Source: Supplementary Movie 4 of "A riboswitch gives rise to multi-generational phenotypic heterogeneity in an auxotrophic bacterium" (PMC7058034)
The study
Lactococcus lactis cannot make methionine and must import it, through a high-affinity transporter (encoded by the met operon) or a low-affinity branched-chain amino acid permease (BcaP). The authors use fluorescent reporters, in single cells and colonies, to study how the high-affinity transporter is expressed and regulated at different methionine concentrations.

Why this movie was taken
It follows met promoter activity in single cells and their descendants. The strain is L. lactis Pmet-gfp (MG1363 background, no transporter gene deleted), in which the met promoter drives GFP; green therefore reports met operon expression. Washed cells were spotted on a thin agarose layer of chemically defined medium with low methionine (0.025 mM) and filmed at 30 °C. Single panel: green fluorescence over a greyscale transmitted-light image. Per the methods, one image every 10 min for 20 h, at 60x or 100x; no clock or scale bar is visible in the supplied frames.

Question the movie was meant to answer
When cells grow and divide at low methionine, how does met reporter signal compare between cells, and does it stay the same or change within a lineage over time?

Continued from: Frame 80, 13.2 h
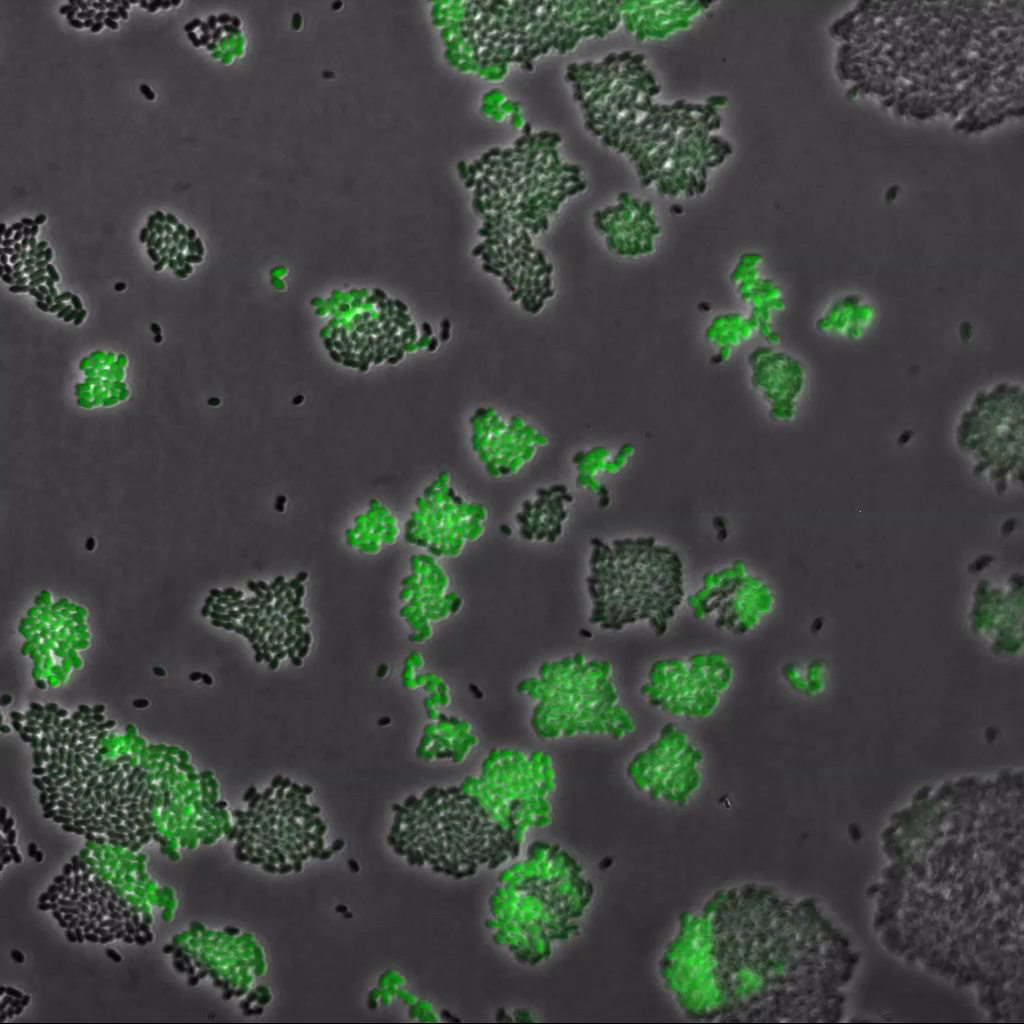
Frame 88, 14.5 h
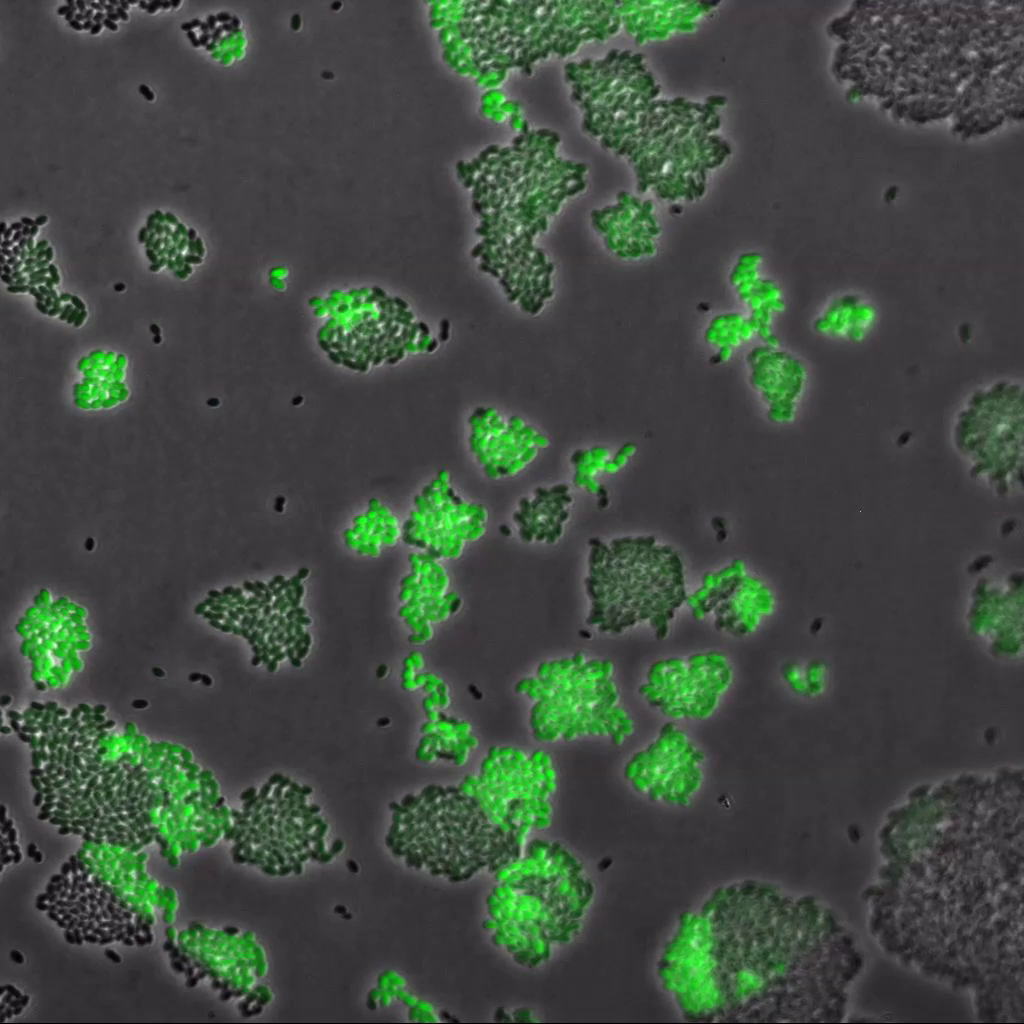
The microcolonies are now nearly stationary, yet many weakly expressing lineages keep accumulating met reporter. Outlines advance by no more than about a cell width in 1.3 h, while the faint signal strengthens gradually across several isolated colonies and the large ones near the top edge. With so little dilution, even modest promoter activity would build up GFP, aided by slow maturation. If new GFP is being made, these cells still have some methionine, perhaps from residual uptake or protein turnover.

The late response is less shared than I suggested at 13.2 h. One colony at the left edge brightens in its lower part while its upper cells stay dark, and the large mixed colony near the bottom brightens in the dim region beside its bright cells but not on its far side. A dark lower-left colony still touches fluorescent cells without lighting up, and most undivided singles remain dark. Such sharp internal boundaries argue against uneven illumination or local methionine alone. Subgroups, probably sublineages, therefore seem to differ in how readily they induce met.

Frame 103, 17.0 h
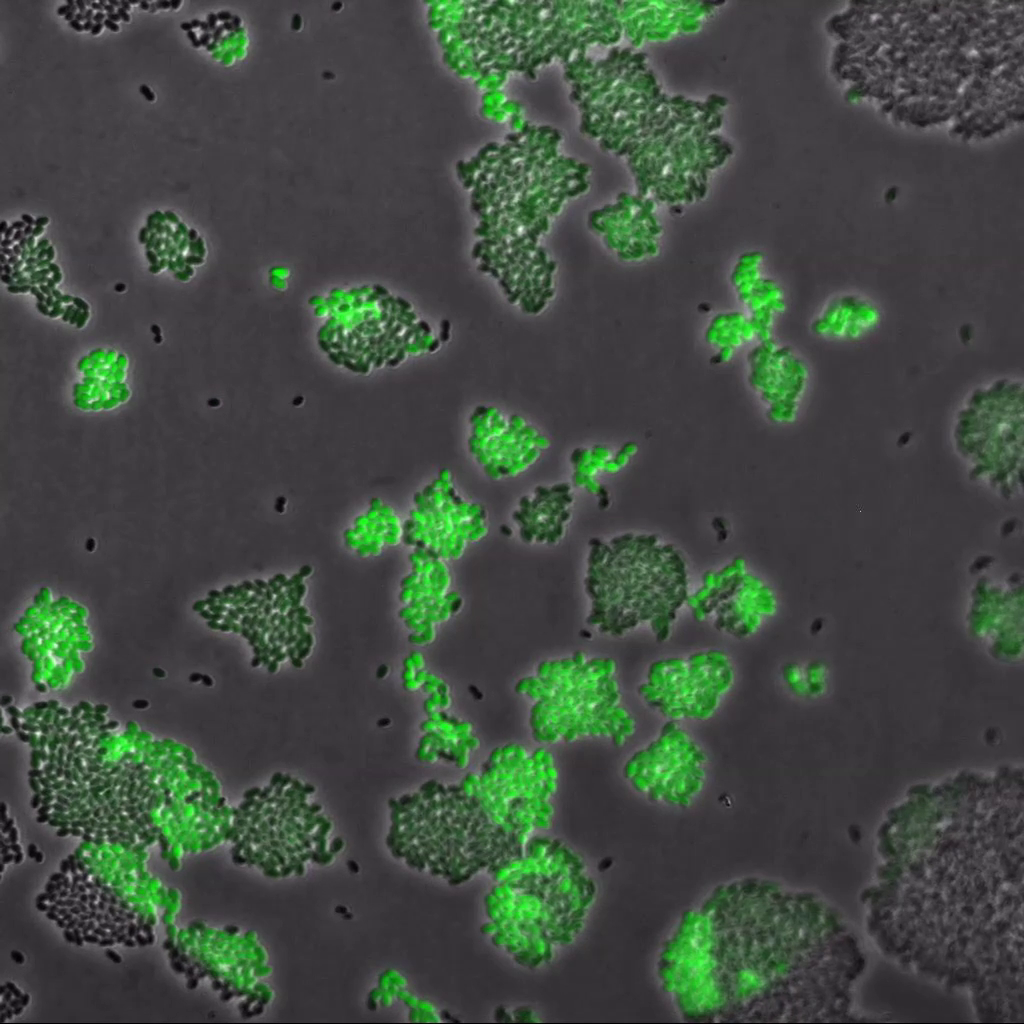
The microcolonies have settled into a near-stationary state, and the late rise in met reporter has ended. Over 2.5 h most colonies barely expand; the clearest advance is near the top edge, where two weakly expressing colonies now meet. Bright and faint lineages go on gaining signal more and more slowly until about 16 h, then both turn downward, so that by 17.0 h they are a few per cent below their peak and about level with, or slightly above, 14.5 h.

With almost no division to dilute it, a falling signal means that GFP is now lost, or made less fluorescent, faster than it is replaced. Synthesis has probably slowed as methionine or another nutrient ran out. Bleaching, proteolysis or acidification of the cytoplasm by lactic acid could then show through. What remains is largely a record of earlier expression.

Hours of shared depletion have not evened out the lineages: the dark lower-left colony still touches fluorescent cells without lighting up, and mixed colonies keep their internal boundaries. This supports lineage-dependent differences, but without growth it no longer tests inheritance.

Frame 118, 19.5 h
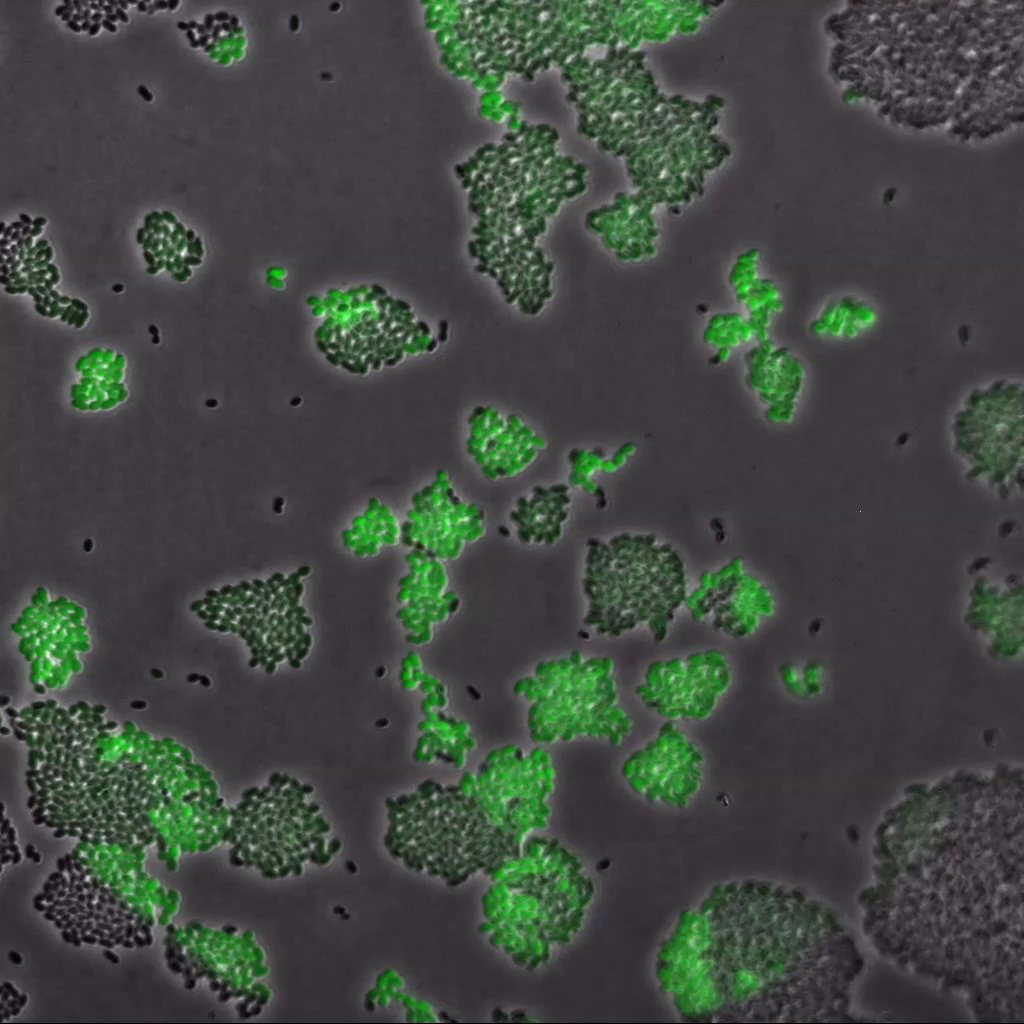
Growth has effectively stopped, and met reporter fades in bright and faint lineages alike, by about a quarter over 2.5 h. Outlines hold throughout, so division is not diluting GFP; signal loss must outpace new production. Bright and faint lineages lose nearly the same fraction, which points to a cause they share rather than to lineage-specific promoter control. Synthesis has probably become low as nutrients ran out. Bleaching may contribute, but several fluorescent founders that stayed undivided kept most of their signal through the first 7 h, so it is unlikely to be the whole cause unless those cells were replacing GFP. Lactic acid from fermentation could acidify the cytoplasm and quench GFP, and proteolysis may add to the loss. The fade therefore need not mean that met promoters were newly shut off.

The lineage pattern survives: dark and fluorescent cells still abut in mixed colonies, and the ranking between colonies is largely unchanged. Over the whole film, founders' descendants mostly kept their met state while growing, with some switching on and a late graded rise. Dark lineages built some of the largest colonies, so strong met expression was not needed for growth here. BcaP alone is a doubtful supplier, because a strain lacking the met transporter needs about 0.5 to 5 mM methionine (PMC7375092); dark cells probably keep some met transporter below the reporter's detection. Many singles never divided and may be dormant or dead.

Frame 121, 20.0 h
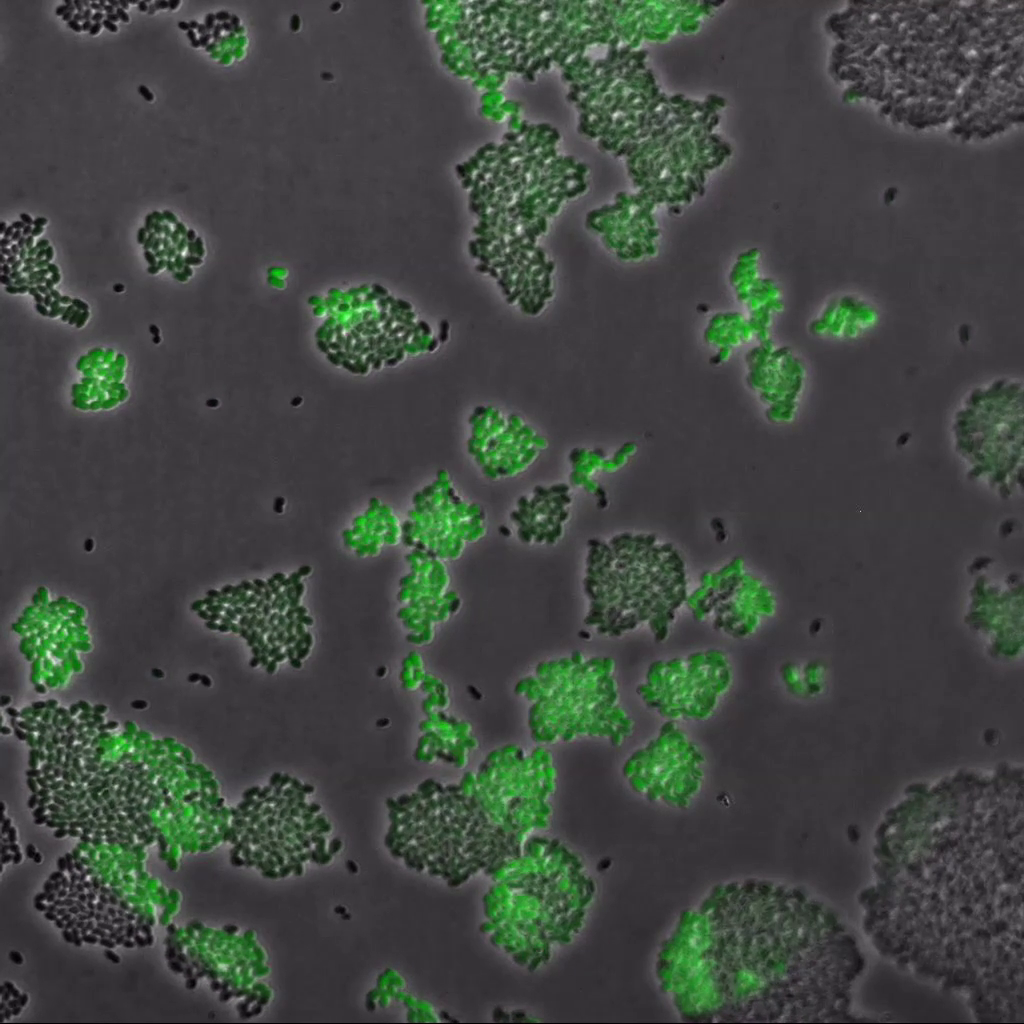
The microcolonies remain in their stationary state, with no visible growth, division or switching in this last half hour. Colony outlines hold, and the met reporter keeps fading, by about 7% in bright lineages and by a similar fraction in faint ones. This continues the decline of the preceding hours at much the same pace, so it is not a sudden collapse such as mass lysis, which would empty cells of GFP and change their contrast. Remaining GFP probably still records expression from before growth stopped, so present promoter activity cannot be read from it.

Fluorescent and dark cells still abut in the mixed colonies, so the lineage pattern has outlasted growth by several hours. How the dark lineages fed themselves stays open, because both transporters are intact here and GFP reports only met promoter activity. Separating BcaP from a low, undetected level of met transporter would need strains lacking one of them at this same low methionine.

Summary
*L. lactis* cannot make methionine, so it must import it through the met-encoded transporter or BcaP. GFP reports met promoter activity, but its level also reflects past expression and dilution by growth. At 0 h founders already differ: most are dark, a minority fluorescent. Until about 4.7 h most cells are in lag, and only a few dark ones turn on, mainly in the first 1.3 h. By 7.2 h many founders, dark and fluorescent, have formed short lineages, and by 12.2 h microcolonies. Fluorescent lineages stay bright while dividing, so their promoters must remain active. Dark lineages grow too; because a strain left with BcaP alone needs about 0.5 to 5 mM methionine (PMC7375092), they probably keep some met transporter below detection. After about 11.3 h growth slows sharply, probably as methionine runs low, and bright lineages accumulate GFP about three times as fast per unit cell area, while many dark lineages gain faint signal from about 11.8 h. This is more than reduced dilution and fits graded induction. Signal peaks near 16 h, then falls by about 30% by 19.5 h in bright and faint lineages alike, probably through low synthesis with acid quenching, proteolysis or bleaching. Bright–dark boundaries persist to 20 h, and many singles never divide.

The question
Met reporter is strongly heterogeneous between cells on the same low-methionine medium and mostly stable within lineages during growth. The clearest evidence is between 7.2 and 11.3 h: dark and fluorescent lineages each expand several-fold, keeping their state even where they touch. Stability is not absolute. Some founders brighten during lag. At about 8.2 h one cell of a dark chain near the top edge turns on, and a fluorescent patch appears in a dark colony near the bottom by about 9.7 h; both grow into fluorescent sublineages, so the new state is inherited. No convincing switch from bright to dark is seen, though stable GFP would delay one. The late rise is different: it is graded, spans many lineages and begins as growth slows. In the study's 1 mM methionine film no such late surge appears, which supports low methionine rather than the end of growth alone, though display settings may differ. The movie answers clearly that cells differ and that lineages largely keep their state, but only partly how heritable it is, since growth spans few generations and little division follows 13 h.

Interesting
1. The largest colonies are dark, and many fluorescent ones are small, yet around 9 to 11 h followed dark and bright colonies double at similar rates, about every 1.5 and 1.6 h. Size therefore mainly reflects lag and founder number, not an obvious growth cost. Of followed founder groups, about a fifth of the dark and a tenth of the fluorescent had more than tripled in area by 7.2 h, although a larger share of dark ones had not grown. Confidence is moderate for similar rates, low for lag. Many more founders and strains lacking one transporter would test this.

2. Late induction splits some colonies: at 14.5 h the left-edge colony has dark upper and faint lower cells, and a dark lower-left colony never clearly responds despite touching fluorescent cells. The huge right-edge colonies also stay mostly dark. Sublineages may differ in how readily they induce. Confidence is high that the pattern is real, low on cause. Tracking ancestry, with a second constitutive reporter, and shifting methionine in microfluidics would test this.

3. Many singles, dark and fluorescent, never divide in 20 h. They may be dormant, dead or damaged by washing. Undivided fluorescent singles do not join the late rise, which suggests that induction needs active metabolism. Confidence is high that they do not divide, low on why. Viability dye and added methionine would distinguish these.

